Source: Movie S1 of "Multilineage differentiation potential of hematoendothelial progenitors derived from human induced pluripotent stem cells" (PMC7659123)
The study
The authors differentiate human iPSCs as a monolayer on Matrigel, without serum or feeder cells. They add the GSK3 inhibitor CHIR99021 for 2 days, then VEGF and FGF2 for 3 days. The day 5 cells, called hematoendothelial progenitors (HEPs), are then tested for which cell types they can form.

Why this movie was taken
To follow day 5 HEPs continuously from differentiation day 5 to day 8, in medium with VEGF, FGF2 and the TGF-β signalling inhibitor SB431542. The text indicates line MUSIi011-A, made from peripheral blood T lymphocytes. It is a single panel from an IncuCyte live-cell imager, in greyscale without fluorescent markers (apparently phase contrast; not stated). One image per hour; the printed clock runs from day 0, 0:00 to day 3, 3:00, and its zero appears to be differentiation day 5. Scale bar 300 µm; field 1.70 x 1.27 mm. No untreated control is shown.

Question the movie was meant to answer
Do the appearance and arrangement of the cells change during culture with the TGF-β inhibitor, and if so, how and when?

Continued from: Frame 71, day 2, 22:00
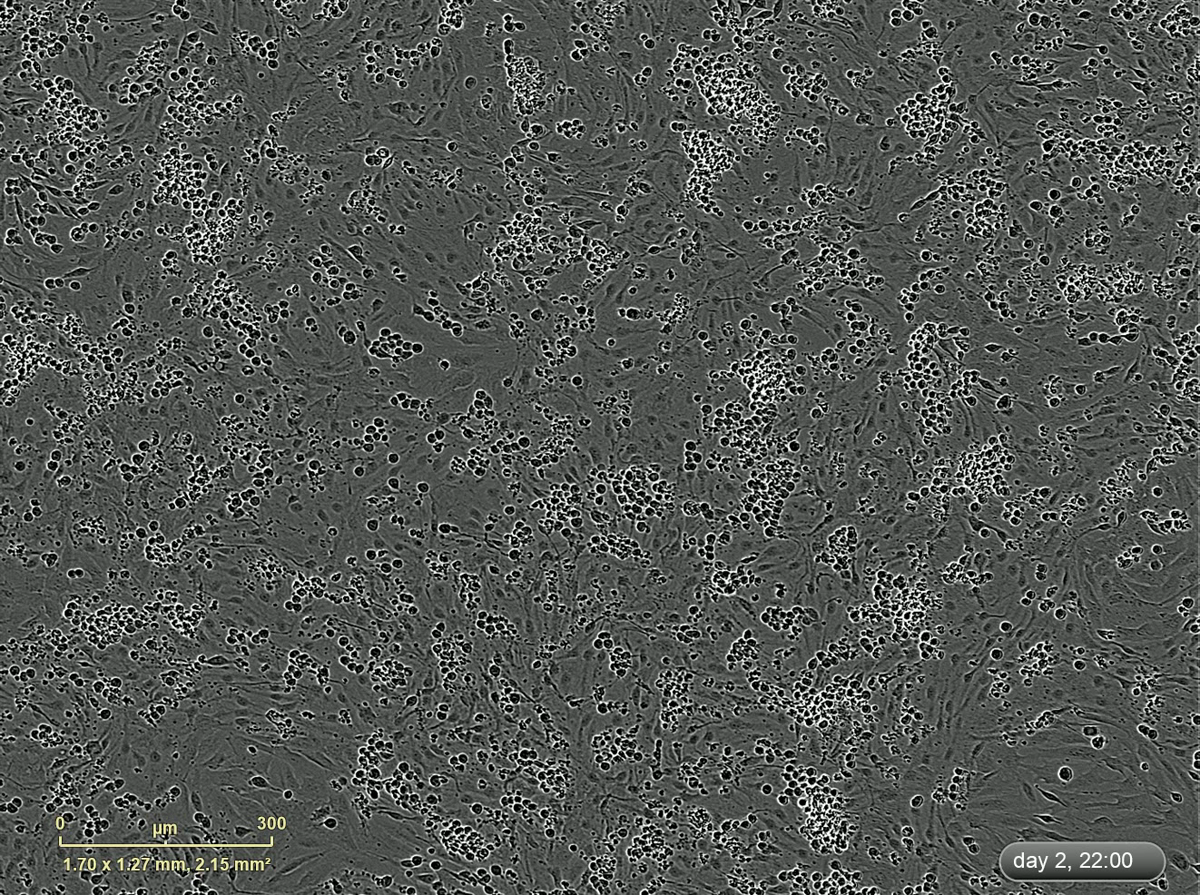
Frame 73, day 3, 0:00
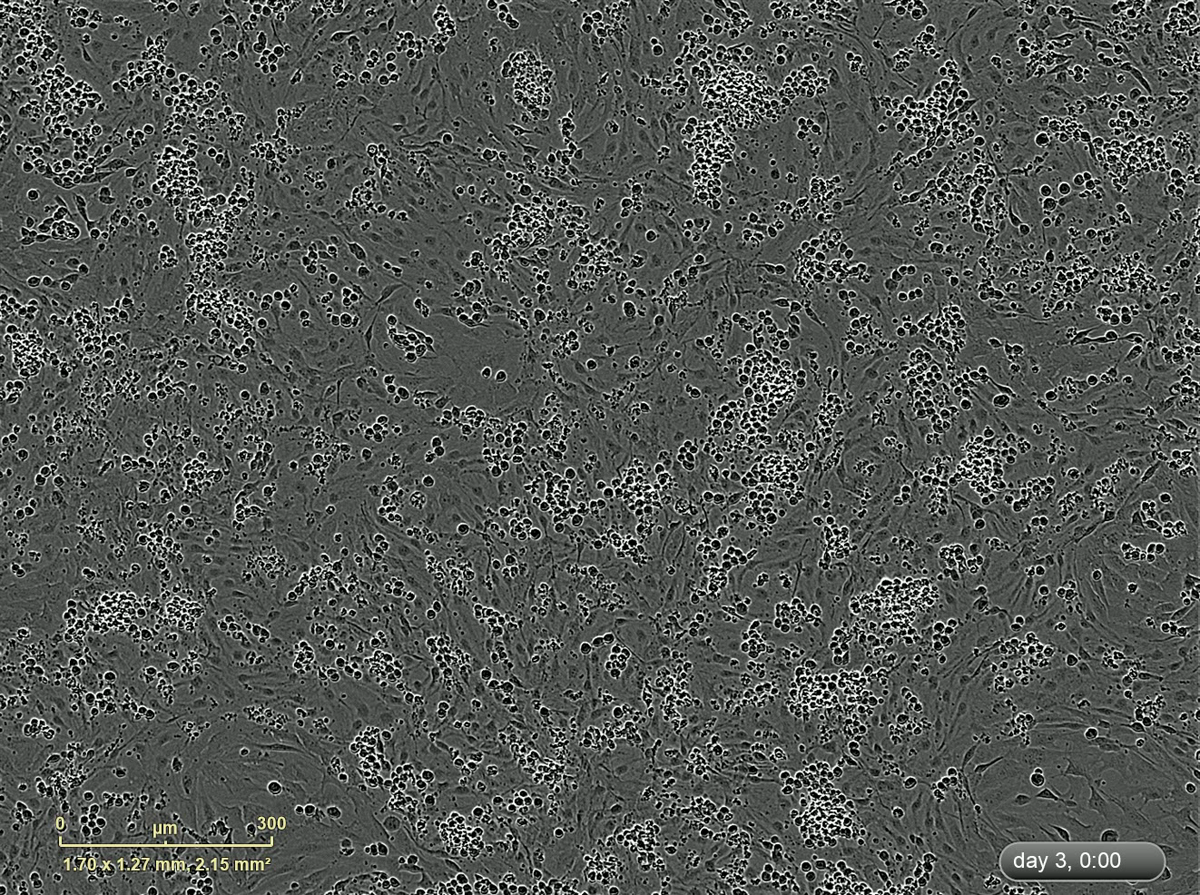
Round cells keep condensing into firmer groups without a clear rise in number. Right of the culture's centre, three loose, ragged groups tighten: the lower two are already compact by 23:00 and stay so, while the upper one first spreads, then packs by 0:00. The column above does the opposite, staying whole at 23:00 before parting into two groups. Weak mutual adhesion on a moving layer still explains both, and two hours is too short for division to be the main source.

Near the right edge, where spindles had shortened, a row of round and tapered cells now includes long, thin spindles with fine processes. Some cells have probably re-extended on new adhesions, so the retraction I suggested need not end in detachment, though new arrivals remain possible.

Beside the column, flat cells curve around a granular body in a small whorl, perhaps enclosing debris; engulfment is not resolved. The attached layer remains mixed.

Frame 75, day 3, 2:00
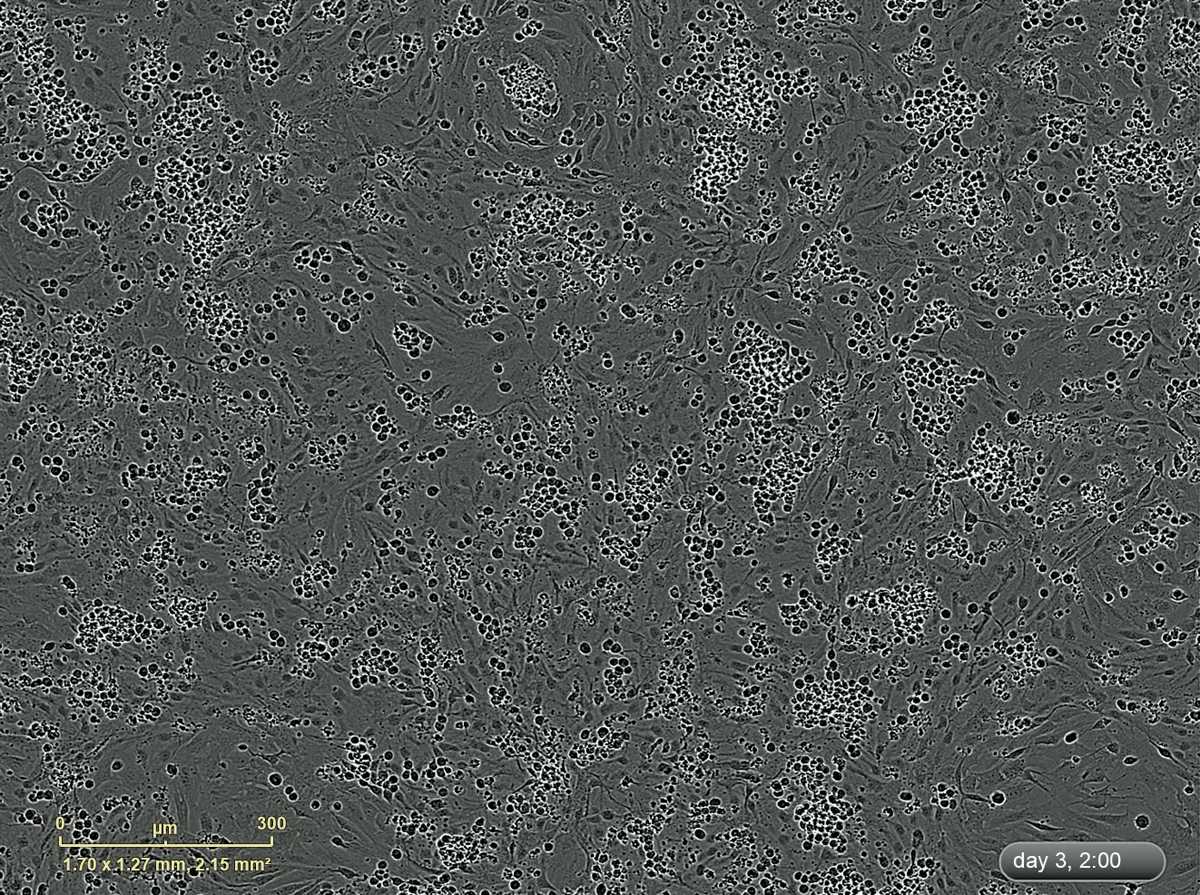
Round cells keep regrouping without a clear rise in number. Toward the top right, a ragged group draws in by 1:00 and is dense by 2:00, while right of the culture's centre a lengthwise band parts into two clusters. Further right, a column joins up at 1:00, then spreads below into a wedge as its upper part shrinks. These opposite hourly changes still fit weak mutual adhesion on a moving layer better than division.

Near the right edge, the long, thin spindles draw in by 1:00 to a row of mostly round cells joined by thin processes. By 2:00 the row contains tapered cells again, beside a small round cluster. Shape therefore changes back and forth within hours, as expected of loosely attached cells that repeatedly grip and release the layer below, though exchange of cells is possible.

The granular body beside the column stays in place, but the flat-cell outlines curving around it are clear at 1:00 and faint by 2:00. The surrounding cells may have flattened or rearranged, and enclosure of debris is neither shown nor excluded. Near the top, elongated cells still ring a cluster that looks more granular, suggesting continued death or tighter packing; clearance is unproven. The attached layer remains mixed.

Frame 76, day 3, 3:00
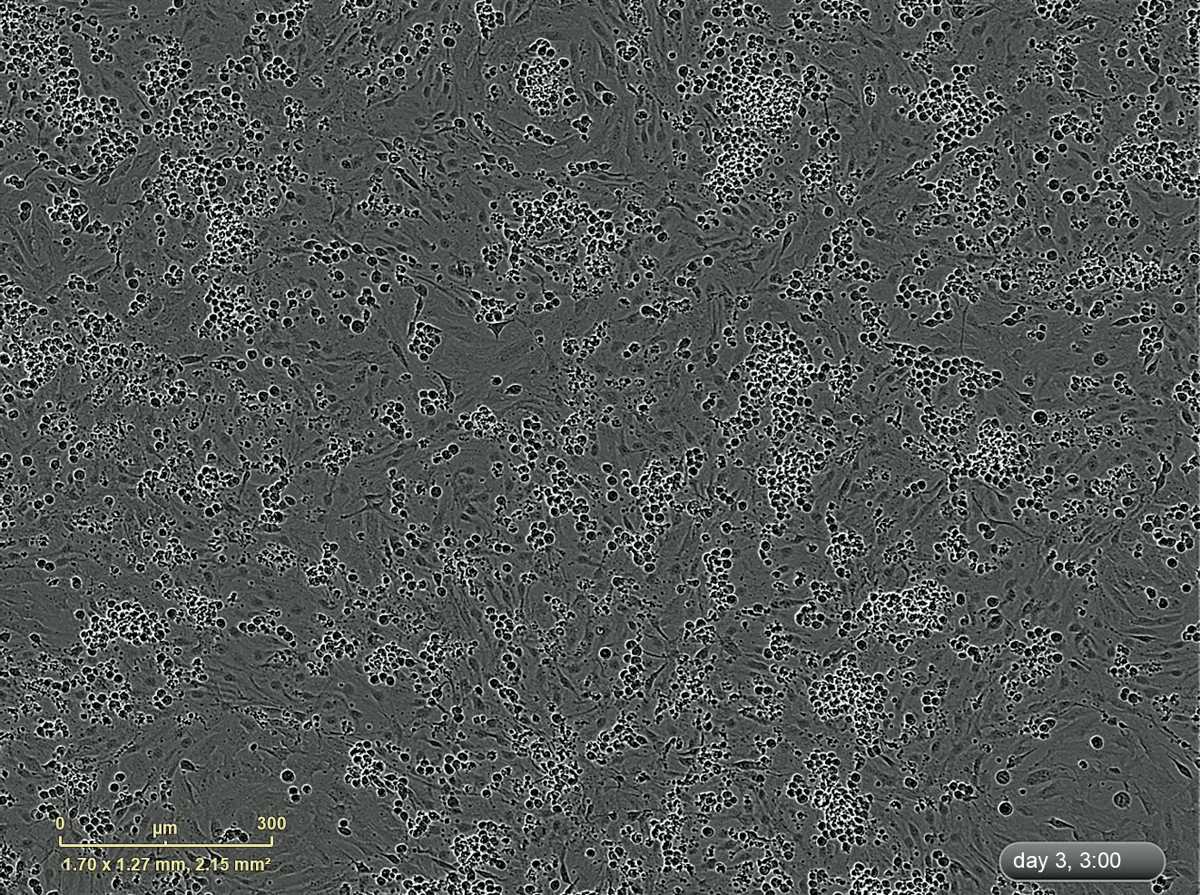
Round cells keep regrouping over the last hour without a clear rise in number. Right of the culture's centre, the wedge parts: its broad end stretches into a crosswise band, while its tip becomes a separate small group beside the neighbouring compact cluster. A large round cell and a thin process nearby barely move, so this is local rearrangement under weak adhesion, not drift of the whole culture.

On the bottom-right flat patch, cells are dividing. Two large round cells, over 20 µm across, each hold a pair of parallel dark bars, as in anaphase, with other smooth round cells nearby and dim flat cells around them. Some tapered cells have gone, and part of this shape change is therefore probably mitotic rounding. The ringed cluster near the top shows more distinct round cells, so its granularity last hour may partly have been tight packing, not just death.

Across three days, early spreading gave a crowded mixed layer by about 20 hours. Round cells kept accumulating to the end, more than doubling after about 30 hours, while their groups merged, split and packed. No uniform endothelial-like sheet formed; identities and the inhibitor's role remain unproven.

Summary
Human iPSC-derived progenitors formed a crowded adherent layer that carried accumulating round, loosely attached cells. VEGF and FGF2 support growth and vascular-blood fates, while SB431542 blocks signalling that can favour contractile, mesenchymal states. At 0:00, spindle and stellate cells formed a mesh with bare Matrigel between them. They spread largely within the first hour, too fast for a fate change, then increased in density through about ten hours, probably partly by division. By about 20 hours they formed a near-confluent mixture of flat and spindle cells, and by day 1, 6:00 round-cell clusters were common.

Round cells accumulated throughout. Recognisable ones rose from about 80 per field at 10 hours to 370 near 30 hours, 660 at day 2, 11:00 and 950 at the end. Packed clusters make these undercounts, and single hours scatter too much to show the rise. Clusters meanwhile merged, split and packed through apparently weak adhesion. Some cells alternated hourly between round and tapered. Flat cells still appeared to divide on day 3. Granular masses suggest concurrent death. Spindles and flat cells persisted throughout.

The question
Appearance and arrangement clearly change. The movie answers what changed and when, but only partly answers the question, because without an untreated control it cannot show that the inhibitor caused it. Day 0, 0:00 shows a spindly mesh; the hours to day 0, 20:00 show spreading and near-confluence; day 1, 6:00 and 12:00 show grape-like clusters over a flat and spindle layer; day 2, 11:00 to day 3, 3:00 show larger, denser patches. Smooth round cells accumulating over a living adherent layer fit haemogenic endothelium releasing blood progenitors. In a related protocol SB431542 on days 5 to 7 increased CD43-positive progenitors (PMC7132876). Detachment, division and death remain alternatives. Neither endothelial nor blood identity is shown.

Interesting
1. Round and tapered forms may be reversible states. Left of centre, a round knot at day 2, 20:00 was a tapered bundle at 21:00 and a round knot again at 22:00; a row near the right edge behaved similarly. Cells may repeatedly grip and release the layer below, so rounding alone is poor evidence of endothelial-to-haematopoietic transition. I am fairly sure of the shapes, less sure that they are the same cells. Test: image every few minutes with CD144, CD43 and CD45 reporters or live antibodies and a death dye.

2. Round cells collect in lasting neighbourhoods, while the bottom-right flat patch stays sparse, at about a fifth of the average density by the end, although flat cells there enter mitosis. Neighbouring spindles may produce, hold or support round cells, or flat cells may not retain them. I am sure of the sparse patch, less sure that spindles matter, since clusters hide what lies beneath. Test: track cells back to their origin, stain afterwards for endothelial and mural markers, and reseed sorted round cells on each surface.

3. Smooth round cells keep increasing while granular material persists nearby, so survival and death may run in parallel. Some clusters look granular one hour and regain distinct cells the next, so tight packing mimics part of this. Test: a caspase-3/7 reporter with EdU, and colony assays of collected round cells, with and without SB431542.

